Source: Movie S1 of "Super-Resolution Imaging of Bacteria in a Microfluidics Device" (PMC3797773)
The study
The authors build a simple microfluidics chamber in which bacteria are held on a chemically treated coverslip (poly-L-lysine or chitosan) and dyes are injected and imaged in sequence. They compare it with agarose pads for single-molecule super-resolution microscopy.

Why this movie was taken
It is part of the tests of how the surface treatment affects the bacteria. Cells of the rod-shaped bacterium Bacillus subtilis, taken from an exponentially growing culture, were injected into a chitosan-treated chamber and left to attach. They were then filmed at 23°C while fresh medium (20% LB) flowed through at 5 µl/min. This is a single bright-field panel with no fluorescent marker; the cells appear as dark rods on a grey background. The exact strain is not stated for this movie. One image every 2 min; the printed clock runs from 0 to 162 min. No scale bar; the frame is 137 by 154 pixels.

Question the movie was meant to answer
How do bacteria on a chitosan-treated surface behave over time under medium flow, in terms of their length, number, shape and position?

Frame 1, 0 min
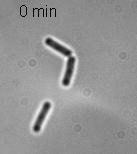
Three *Bacillus subtilis* rods lie flat along the chitosan-coated glass, probably held by attraction between the positively charged polymer and the anionic teichoic acids of their thick Gram-positive wall. In this species, growth normally lengthens the rod at nearly constant width: MreB-guided synthesis inserts peptidoglycan along the side wall while autolysins loosen the older wall so it can stretch under turgor. FtsZ then directs a septum across midcell, and hydrolases later split it, so sisters can stay linked for a time after their cytoplasms are separate.

The upper two cells fit that late stage. They meet pole to pole with a clear notch between them and a sharp bend at the junction, so they are probably sisters from a recent division, hinged at a partly split septum, although two cells that settled end to end would look similar. The third cell lies apart. All three are evenly dark, smooth-sided and of similar length, with no obvious midcell constriction, which suggests intact cells, though an unconstricted septum could escape bright field.

The test is whether adhesion permits growth. Polycationic chitosan can disturb bacterial envelopes, and anchoring could hinder elongation or separation. One frame cannot show growth; at 23°C in dilute LB, it should be slow.

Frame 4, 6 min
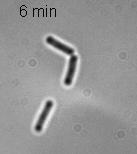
The three bacteria stay firmly attached and intact and lengthen only slightly. Each rod gains about 3–5% in length at unchanged width, roughly one pixel of the original image. The gain builds up over successive frames in all three, which suggests slow growth, but so short a record cannot prove it. If sustained, 3% in six minutes would mean doubling in about two hours, so wall synthesis in this cool, dilute medium looks slow rather than arrested.

The cells keep their spacing and nearly keep their angles as all three shift together by a similar amount. This is most simply drift of the coverslip under the microscope, not gliding, swimming or detachment in the flow.

The presumed sisters also keep their sharp bend and close polar contact, so the junction neither opens nor straightens. A residual wall link could hold them, but adhesion along each rod would do the same. No cell shows a new constriction or the loss of contrast expected from lysis.

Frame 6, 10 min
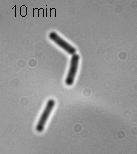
The outer sister has pivoted about its contact with its partner, so chitosan is not locking that rod down along its whole length. Its far pole swings by roughly 9°, mostly after 8 min, opening the bend between the pair. Meanwhile the poles at the junction stay together and the other sister keeps its angle. A patch of wall on the outer rod probably lost its grip, allowing the cell to slip to a new angle while the junction acted as a hinge. A residual septal wall link would fit, though pole-to-pole adhesion could also serve. Flow or stress stored by growth against a sticky surface might have driven it; one step cannot separate these.

The small shift shared by all three bacteria still fits drift, but drift cannot rotate one cell alone. Each rod may be another 2–3% longer, compatible with continuing slow side-wall growth but still near the measuring limit. No cell divides, constricts or lyses.

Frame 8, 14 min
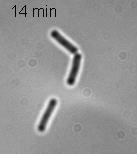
The outer sister has settled again. After a last turn of 2–3° by 12 min its pivot stops, and the bend between the pair then holds to within a degree or two. The earlier swing therefore looks like one brief slip followed by renewed adhesion, as expected if many weak contacts between wall and chitosan break and re-form. Steady flow alone would more likely have kept turning a loose rod, so local release of stored stress is somewhat favoured, though not shown.

Slow elongation remains likely. All three cells gain roughly 2–3% in length, at unchanged width, so the cell that slipped grows no differently from the other two. These gains are still around a pixel, but their direction agrees with the earlier intervals, as continuing side-wall synthesis under turgor would predict. The inner sister is gently curved, as it was at 10 min, possibly because uneven adhesion bends its wall.

The sisters' junction holds, and no cell shows a new constriction or lysis. The sideways shift common to all three still fits drift.

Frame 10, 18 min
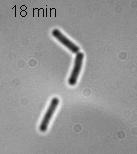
All three *B. subtilis* cells are probably still elongating against their anchorage. From 14 to 18 min each gains about 2–3% in length, with no visible widening. Each gain is again about one original pixel or less, but repeated gains in the same direction now make slow growth more likely than measuring error. Taken over the whole 18 min, the rods have lengthened 11–13%, which would mean doubling in about 105–115 min, so chitosan contact has not halted wall synthesis.

The outer sister keeps the angle it took after its slip, which supports renewed adhesion. The pair's junction neither opens nor bends further. The inner sister stays curved, and its bend has probably deepened by a degree or two since the start. As its wall lengthens, uneven grip or pressure along the linked pair could increase that curve, which was already present at attachment.

The common displacement still fits stage drift; the stationary background rings are probably in the optics, so they do not exclude it. No new constriction or lysis appears.

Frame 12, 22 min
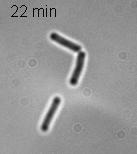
The outer sister slips again, so its regrip after the first swing was temporary. It barely turns until 20 min, then swings about 12–14° by 22 min, this time toward the inner sister, sharpening the bend that the first slip had opened. The pair's poles stay together while the inner sister hardly turns, so the junction again acts as a hinge.

This corrects my view of one isolated slip. Repeated holds and jumps fit stick-slip adhesion, in which wall–chitosan contacts hold until a patch fails. Steady flow alone does not easily explain swings in opposite directions. Elongation of two linked, partly anchored rods probably compresses their chain, and a bent chain can relieve that stress by folding further, though uneven grip or flow could also contribute.

The inner sister and the separate cell again gain roughly 2–3% in length without widening, so growth looks increasingly secure; the slipping outer sister shows no clear gain in this short interval. The inner sister's own bend has crept up to about 11° from 7–8° at the start, as a growing rod compressed along its axis might do. No cell shows a new constriction.

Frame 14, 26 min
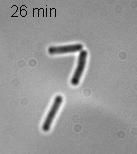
The outer sister has lost most of its hold on the chitosan and folds sharply toward its partner. It turns only about 3° by 24 min, then swings roughly 30° by 26 min, narrowing the angle between the two rods from about 100° to under 70°. Its far pole sweeps almost half a cell length, far more than growth could push it in two minutes, so wall contacts must have failed along much of the rod. Growth stress may have triggered the release, but flow or thermal motion could have carried the freed rod.

The junction survives this large rotation: the poles stay together and the inner sister barely turns. That strengthens the case for a flexible residual wall link, though sticky poles remain possible. The far half of the outer rod also looks softer, perhaps because it is slightly raised or still moving.

The inner sister and the separate cell each gain about another 3% in length, so anchored cells keep growing. No new constriction appears.

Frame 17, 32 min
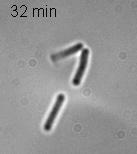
The outer sister is now peeling off the chitosan from its far pole, still held at its junction with the inner sister. It first keeps folding inward in uneven steps of about 4–9° every 2 min, closing the angle between the rods to just under 50°. By 32 min its far half fades to about half its former contrast and blurs, as expected of a rod tilting up out of focus. Its projected length hardly changes, so the tilt is probably still modest. Lysis would probably pale the whole cell, yet the junction end stays dark, and the sharp neighbours rule out general defocus. The far pole was crisp at 28–30 min, so any lifting suspected at 26 min was slight or temporary.

The repeated one-way turning suggests a creeping, weakened grip under flow or growth stress, rather than free thermal wobbling. The junction now bears much of the load, favouring a wall link.

The inner sister lengthens about 7% and the separate cell about 4%, without widening, so adhered cells are clearly growing. The inner sister's bend has reached about 13°, nearly twice its starting value, while it carries its partner.

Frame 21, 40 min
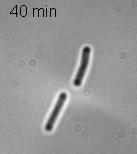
The outer sister has let go and left, completing its peel from the chitosan. It is gone by 34 min, so its last attachment failed within two minutes, and no pale ghost remains as lysis would probably leave. Autolysins may have cut a residual wall link, or flow may have pulled a weak polar contact apart; the release cannot tell these apart, so I overstated the case for a link. Flow probably carried the cell off, though swimming is possible.

The inner sister stays anchored with a smooth, rounded pole where its partner sat. It also remains curved: its bend of 13–14° eases by only a degree or two by 40 min. Compression against the partner therefore does not maintain most of that shape, leaving uneven adhesion or a bent wall.

Both remaining cells keep growing: over eight minutes each lengthens roughly 6–8%, without widening, consistent with doubling in 80–100 min. Their facing poles draw closer as they elongate. Neither shows a clear constriction, so the loss reflects detachment, and division has not yet offset it.

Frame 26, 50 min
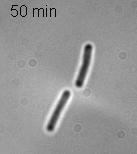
Loss of the neighbour has not slowed growth: both remaining bacteria keep adding side wall while held on the chitosan. Over ten minutes each lengthens by roughly 8–9%, several original pixels, at steady width. The growth is gradual and fits doubling in about 90–95 min, slightly faster than in the first 20 min.

This extension brings their facing poles closer, narrowing the gap by about a quarter without contact. The separate cell advances mainly at that facing pole while its other end follows the shared drift. In *B. subtilis*, wall is inserted along the side rather than at the poles, so this probably reflects a firmer grip at the far end, not polar growth.

By 50 min the separate cell, nearly straight at 40 min, begins to bow slightly. Its neighbour is not yet touching, so uneven adhesion during elongation is a likely cause, although uneven wall growth is possible. The inner sister relaxes a little further, from a bend of about 12° to 10–11°, so its lost partner may have added a small part of the curve. It remains bent near midcell, but neither cell clearly constricts; a flat, early septum could be hidden.

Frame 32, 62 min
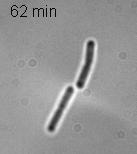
Both anchored cells now elongate somewhat faster than before. Each gains roughly 12% over 12 min at unchanged width, about five original pixels, which fits doubling in about 75 min against roughly 90 min in the previous ten minutes. Side-wall synthesis therefore continues on chitosan and is speeding up.

Adhesion seems to decide which end moves. The separate cell again extends mainly at the pole facing the inner sister, narrowing the gap by more than a third, while the inner sister lengthens mostly at its opposite pole. The facing poles are now very close but slightly offset, and neither cell has been visibly pushed.

The inner sister's bend sharpens by about 4°, concentrated near midcell, and the separate cell loses the slight bow it had at 50 min. Part of the first change and most of the second fall between 56 and 58 min, when the inner sister's half nearer its neighbour turns by 2–3°. Contacts under both cells probably slipped together, perhaps because a small disturbance in the flow or chamber released stored bending. A kink in the inner sister could also mark a forming septum, but no clear constriction confirms one. Neither cell has visibly divided.

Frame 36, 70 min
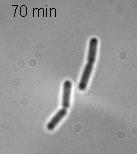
Both anchored *B. subtilis* cells are now dividing, so chitosan contact stops neither growth nor division. The separate cell's midcell notch deepens from 64 min. By 66 min two nearly straight halves are visible, which then fold by roughly 13° at 68 min and 35° at 70 min. A continuous, turgor-stiffened rod should not hinge so sharply, so a septum has probably closed and autolysins are splitting its wall, leaving a flexible link between two daughters.

The halves turn in opposite directions, and the one beside the inner sister swings away from it. Elongation between sticky contacts probably buckled the weakened joint, although flow, crowding or one-sided wall splitting could contribute.

The inner sister gains a fainter notch at its bend by 66–68 min, but its angle hardly changes, so separation is probably less advanced. This shifts my reading of its midcell kink toward a forming septum, rather than uneven anchoring alone. Each original cell's total length still rises roughly 9–10%.

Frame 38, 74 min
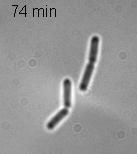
The separate cell's two daughters are still hinged at their division site, and the joint is buckling further as both grow. The fold deepens from about 37° to 50° by 72 min, then holds near that angle as the joint regrips or reaches a limit. The joint moves sideways while the outer ends barely spread apart: the chain's contour gains roughly 5%, its end-to-end distance only about 2%. This supports my earlier guess that elongation between anchored outer ends bends the weakened septal wall, although the size of each jump suggests that slipping chitosan contacts also release stored strain. The daughters' facing ends now look rounded, as expected while autolysins split the septum into new poles.

The inner sister's midcell notch becomes clearer, especially by 74 min, while its bend stays near 13°. A septum there is now more likely, with separation lagging behind that of its neighbour. It also lengthens about 5%, and the two chains slide past each other side by side without visible collision.

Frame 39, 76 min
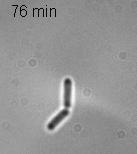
The inner sister's chain has let go of the chitosan, and both its halves vanish within two minutes. Until 74 min it was sharp along its full length and growing, and no pale ghost stays behind, so detachment is far likelier than lysis. The first loss was a slow peel from one pole, whereas this anchorage failed with no visible warning. Losing both halves together fits a pair still joined at its septum, as its shallow notch suggested, so one release could take both.

Growth may itself have weakened the grip. Elongation strains fixed contacts, and *B. subtilis* is known to shed old outer wall through autolysins, which could discard the very layer stuck to the chitosan. Flow or swimming could then have removed the chain.

The other two daughters stay attached, their fold unchanged near 50°, so flow did not sweep the surface clean. Adhesion tolerates growth and division but does not guarantee retention.

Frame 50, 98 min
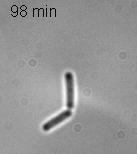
The two remaining daughters keep growing on the chitosan, so the loss of their neighbours' chain did not foreshadow general release. Each lengthens by roughly 23–25% over 22 min at steady width, with no obvious growth pause. That fits doubling in about 67–75 min, much the same pace as just before division, implying side-wall synthesis resumed promptly in both newborn cells.

Their joint folds gradually from 45–50° to the low 60s by 90 min, so 50° was not a mechanical limit as I had suggested. Both daughters contribute to the turning, and their facing poles stay close, probably through residual wall or sticky contact. The outer ends now spread apart by about 14%, so they are not fixed anchors: more than half of the growth pushes them outward as weak contacts slip, and folding absorbs the remainder.

The upper daughter bows slightly by 94 min, then swings back a few degrees by 98 min, probably a small release of stored bending. Neither cell shows a convincing new constriction.

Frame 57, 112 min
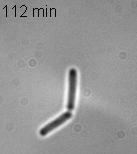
The two daughters keep growing at their earlier pace, but their shared joint now opens instead of folding. Each lengthens by about 14–16% over 14 min at steady width, which fits doubling in roughly 65–72 min and shows no sign that chitosan contact or flow is slowing side-wall synthesis.

The upper daughter does most of the turning: it swings about 6° gradually while the lower one holds its angle within a degree or two, so the fold relaxes from about 60° to the low 50s. Its outer pole is therefore not fixed, and its bow eases slightly, probably as stored bending is released through slipping contacts. The outer ends spread nearly 20%, slightly more than the chain lengthens. This limits my earlier view: growth does not always feed folding, and the direction depends on which contacts yield.

The facing poles stay close, perhaps with a slightly clearer gap, as continued septal wall splitting could produce. Neither daughter visibly constricts.

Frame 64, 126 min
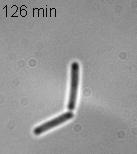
The joint folds again, reversing the opening seen before 112 min, and now the lower daughter does the turning. It holds its angle until about 116 min, wavers by a few degrees, then swings about 8° toward its sister between 122 and 126 min. The upper daughter barely rotates. The fold returns from the low 50s to the high 50s, so the weaker grip has probably shifted from the upper cell to the lower, as expected if scattered wall–chitosan contacts fail and re-form independently.

Growth continues throughout: each daughter lengthens about 15–17% at steady width, which fits doubling in roughly 65–75 min, so the swing did not disturb wall synthesis. The outer ends separate by only about 12%; folding takes up the rest, while the lower cell's inner pole shifts outward at the joint. The facing poles stay close, so a flexible septal link or sticky contact probably persists.

Both cells are nearing the age at which another division could appear, but neither has a convincing midcell notch. An early, flat septum could still be hidden.

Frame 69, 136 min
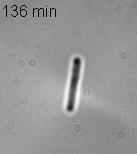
The lower daughter has peeled off the chitosan from its outer pole and gone, much as the first lost cell did. At 128 min its far end is pale and smeared while its pole at the joint stays dark, so the rod was probably tilting up and moving, held mainly by its sister. It also swings roughly 20–25°, opening the fold: flow, thermal motion or recoil of a strained septal link could all do this. By 130 min it is gone without a ghost, so detachment fits better than lysis. Its 122–126 min swing was perhaps an early sign of failing grip.

The upper daughter remains attached, with a smooth, rounded inner pole. It lengthens about 12–15% in ten minutes at steady width, so growth continues, perhaps slightly faster, though measuring error is sizeable. Its outer pole advances most, and it turns a few degrees as its bow largely straightens, suggesting that losing its partner or slipping contacts relieved bending. Midcell darkens slightly, but no definite notch shows division.

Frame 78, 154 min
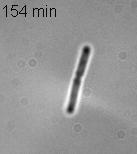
The remaining daughter is now dividing, while its anchored rod keeps elongating. Its slightly dark midcell develops a faint notch by about 148 min that is clear by 152–154 min, so the darkening at 136 min probably marked a forming septum, which autolysins are now starting to split. The previous division became visible at 64–66 min, about 85 min before a comparable stage here. The cell has been doubling its length faster than that, so it reaches this stage roughly a third longer than its parent did. Division has therefore not kept pace with elongation; in *B. subtilis* average length is known to vary with growth rate (PMC8631317), so faster growth is a likely reason.

The two halves stay nearly in line, bent by only 3–4°, unlike the earlier joint that folded within minutes. Septal wall may still be stiff, but the outer pole also advances freely while the inner pole hardly moves, so little compression may build up. The whole rod turns about 2° by 148 min, holds that angle to within a degree until 152 min, then turns another 3–4° by 154 min, probably a slip pivoting near the better-held inner end.

Length rises about 27% in 18 min at steady width, implying doubling in just over 50 min, faster than before.

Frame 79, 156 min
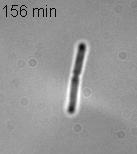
The dividing rod slips again on the chitosan, turning about 5–6° in two minutes in the direction opposite to its 3–4° turn before 154 min. It thus returns to about the angle it held at 144–152 min. Its outer pole sweeps sideways while its inner pole moves much less, so the inner end remains the better-held region, and contacts along the rest of the wall have probably yielded. A turn that reverses within two minutes fits a loosely held rod rocking about that end, through flow fluctuation, thermal motion or release of stored bending, rather than steady flow pushing one way.

Both halves turn by similar amounts, 5–6°, so the bend at midcell increases only from about 4° to 5°, within measuring error. The notch looks slightly deeper, so septal splitting by autolysins is probably continuing, but the joint has not clearly begun to flex.

Both poles stay dark and sharp, so neither end is visibly lifting. Weakening grip preceded earlier losses, but other slips ended in reattachment. Length rises about 2–3%, compatible with continued growth.

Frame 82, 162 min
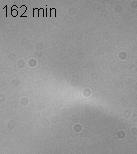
The last dividing pair has left the chitosan, so the surface in view now holds no bacteria. Until 160 min the pair was healthy: it lengthened about 5% in four minutes, with the outer pole advancing and the inner pole held. Its midcell notch became a pale gap between two rounded ends, as expected while autolysins split the septum. The joint bent only slightly, to about 9°, and the whole rod kept its angle after the last slip, so it had regripped.

By 162 min both halves are gone. With both poles crisp until then and no ghost left, detachment is likelier than lysis, though a sudden stage shift cannot be excluded. Like the loss at 76 min, this release had no visible peeling and took both halves, probably because they were still linked.

Overall, these cells kept rod shape, elongated and divided on chitosan, their doubling time falling from about 115 min at first to just over 50 min at the end, but every cell or pair was eventually lost. Growth and wall turnover probably undermine the adhesion, with flow removing loosened cells, although this movie cannot separate those causes.

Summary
Three *B. subtilis* rods lay on the chitosan, probably held by many weak bonds between the cationic polymer and their anionic walls. They lengthened at nearly constant width, as side-wall synthesis under turgor predicts, while stick-slip adhesion set how each rod moved. One of two presumed sisters pivoted at 10 and 22 min, folded sharply by 26 min, tilted up at 32 min and was gone by 34 min; its partner's own bend nearly doubled meanwhile. The separate cell showed a midcell notch by 64 min and hinged daughters by 66–70 min, as expected once a septum closes and autolysins start splitting it. The inner sister notched more slowly, and its whole chain vanished at 76 min. The remaining daughters grew and their joint folded, opened and refolded until one peeled off by 130 min. The last cell began dividing visibly at about 148–152 min, rocked back and forth at 154–156 min, and both halves left between 160 and 162 min. Growth, wall turnover and flow probably weakened adhesion together.

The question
The movie answers this clearly for these few cells, but only partly for chitosan in general. Length: the rods grew about 1.55–1.65-fold from 0 to 62 min and faster later, so chitosan contact did not stop growth. Number: division is clear at 66–70 and 152–160 min, but losses by 34, 76, 130 and 162 min left none. Shape: cells stayed rod-shaped at steady width, some curved, and folded at division sites (112 min). Position: drift shared by all cells was probably the stage, but individual pivots and slips were real. Loss is not inevitable: in the companion Movie S2, also chitosan with the same flow, one cell divides and folds the same way, and its family is still attached at 182 min. Without an untreated, no-flow or agarose control, neither movie shows whether chitosan slows growth or what causes detachment.

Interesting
First, losses took two forms. Single cells peeled outer pole first while hinged to a sister (26–34, 126–130 min); dividing pairs left suddenly (76, 162 min). Shedding of old wall could undermine attachment: in growing *B. subtilis* about 69% of the peptidoglycan is degraded per generation, and outward wall flow requires loss of the outermost layer (PMC12276332). The pattern is fairly clear, the cause speculative, with four losses. Vary flow, compare autolysin mutants, and pulse-label wall to see whether patches stay behind.

Second, division joints fold and reopen by up to tens of degrees, suggesting a flexible septal link loaded by growth. In Movie S2 a daughter goes out of focus yet stays hinged to its sister for over 20 min, which strengthens the case for a link. In *E. coli*, stronger adhesion at old poles makes sisters grow toward each other and buckle (PMC5856753). Here the outer, old poles of the daughters advanced while the joint stayed nearly in place (76–126 min), so that rule may not hold on chitosan. Image membrane and wall dyes, and pause growth or flow separately.

Third, growth speeds up: doubling shortens from about 115 min (0–18 min) to 100 (18–40), 75 (50–66), 65–75 (76–126) and just over 50 (130–160). The last cell is about a third longer than its parent at a similar stage of division. Movie S2 shows a similar change, from 110–130 min early to roughly 60 min after its division, so neighbour loss is an unlikely cause; recovery from loading or adaptation to fresh medium is more likely. The trend is fairly secure, its cause not. Measure many cells, with medium-matched preculture.

